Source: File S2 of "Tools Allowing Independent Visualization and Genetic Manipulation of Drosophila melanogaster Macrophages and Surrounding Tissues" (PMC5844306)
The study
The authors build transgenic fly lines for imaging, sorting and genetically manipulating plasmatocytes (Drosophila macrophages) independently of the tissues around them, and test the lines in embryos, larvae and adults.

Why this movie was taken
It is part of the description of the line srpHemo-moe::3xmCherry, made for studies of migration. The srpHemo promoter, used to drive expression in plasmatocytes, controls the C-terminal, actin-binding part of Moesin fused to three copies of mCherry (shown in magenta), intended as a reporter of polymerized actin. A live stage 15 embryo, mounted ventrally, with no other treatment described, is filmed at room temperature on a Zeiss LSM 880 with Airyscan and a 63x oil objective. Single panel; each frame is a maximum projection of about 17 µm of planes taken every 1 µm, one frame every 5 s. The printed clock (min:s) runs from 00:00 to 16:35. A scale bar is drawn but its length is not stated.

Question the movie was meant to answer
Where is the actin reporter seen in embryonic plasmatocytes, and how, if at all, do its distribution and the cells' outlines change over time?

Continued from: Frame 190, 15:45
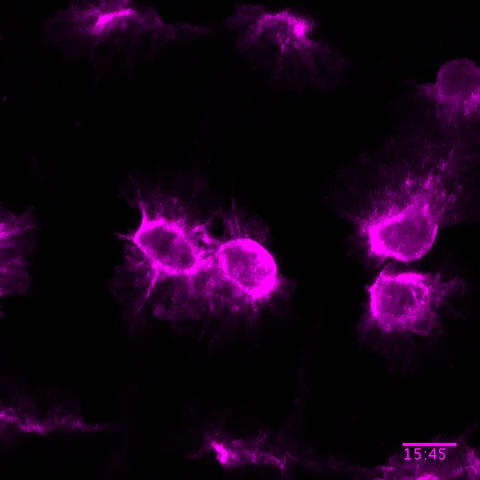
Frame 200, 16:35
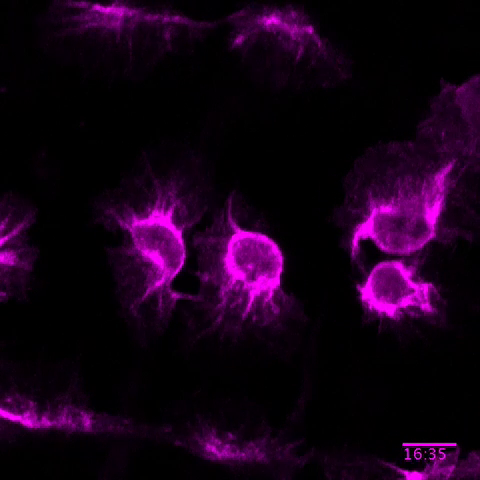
The left and central plasmatocytes separate again almost as soon as they close up, so contact between them remains reversible to the end of the movie. From about 16:00 the processes between them thin to a lower bridge, a gap opens between the bodies by 16:20, and both shift slightly apart; the bridge itself fails only after 16:25. The left cell bends into a crescent with fibres on its upper, lower and far sides, while the central cell moves its strongest actin from its far side to radial fibres below. Contact repulsion fits, but one short process still points across the gap.

In the right-hand pair, the upper cell's wedge becomes a hook reaching down toward its rounded partner. It also builds a thick bundle toward the upper-right cell, whose round body flattens into a thin sheet nearby. The two uppermost cells align actin into a connecting strand by 16:20.

Overall, the reporter marks cortex, radial fibres and transient contact bundles, which reorganize within tens of seconds, usually faster than cell bodies move.

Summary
Stage 15 plasmatocytes behave as loosely spaced, actin-rich cells that keep their bodies in place for long stretches while constantly rebuilding cortex, spikes and lamellae. When lamellae meet, actin often aligns across the contact: between the central and lowest cells at about 01:30, the left and central cells by 02:35, and the central and upper right-hand cells at 04:40 and 12:15 to 12:30. Most links thin or break within minutes, probably through actin disassembly and loss of adhesion, and a new contact can begin before or as the old one lets go (01:50, 11:10). Separation sometimes polarizes a cell away, as in the clear left-central parting at 11:10 to 11:40 and the upper cell's departure from its lower partner at 12:45 to 13:20. Yet partners repeatedly return: the right-hand pair by 03:35, 06:35 and 14:00, and the left and central cells by 14:45, before a gap reopens by 16:20. Repulsion known from other embryos (PMC4398973) fits the partings but not the whole pattern. Myosin pulling is inferred, not measured.

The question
The reporter is strongest around plasmatocyte bodies, in spikes, ridges and contact strands, and weaker in radially ribbed lamellae (00:00, 04:00, 07:15, 12:30, 16:35). It redistributes within tens of seconds. Bodies switch among round, spindle, teardrop and crescent forms, while lamellae spread and withdraw; bodies usually move more slowly, though one shifted about two-thirds of its width in 30 s (12:45 to 13:15). The movie answers clearly where the signal appears and that it and the outlines change. It answers only partly for actin itself: without a second actin label, unbound reporter cannot be separated from bound, and projection adds cell thickness to the signal. It also cannot establish the forces involved, or whether the reporter alters behaviour.

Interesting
First, actin aligns into strong strands across many contacts (02:35, 04:40, 12:30), but the lowest cell's later encounter made only a thin, brief fibre (08:10 to 08:35). In other embryos such a fibre carries myosin, and cutting it speeds lamellar retraction and sends the cell body backward (PMC4398973). Whether the long-lived strand here (02:35 to about 06:35) is the same structure, and what makes a contact strong, is open; adhesion or overlap could decide. I am confident of the alignment, unsure of coupling. Imaging an adhesion marker and myosin with differently labelled neighbours would test it.

Second, the same partners repeatedly part and meet. Repulsion may be balanced by adhesion, shared cues or confinement; crowding by chance is also possible. I am confident of the cycles in two pairs, but not of their cause. Tracking many embryos against random-motion simulations, then perturbing adhesion, would help.

Third, arms and body movement are only loosely matched. The upper right-hand cell moved about half a body width along one strong arm (04:30 to 05:20), and the central cell shifted back after arms failed (05:30 to 05:55, 13:35 to 14:10), as pulling would predict. Yet these shifts were small, the upper body held its place after the 05:30 break, and approach could precede a link or outlast it (07:50, 14:10). Arms may therefore haul in some encounters and mainly sense or guide in others; directed migration is an alternative. Confidence is moderate. Cutting long-lived arms at different ages, with and without myosin inhibition, and measuring body recoil would distinguish these.

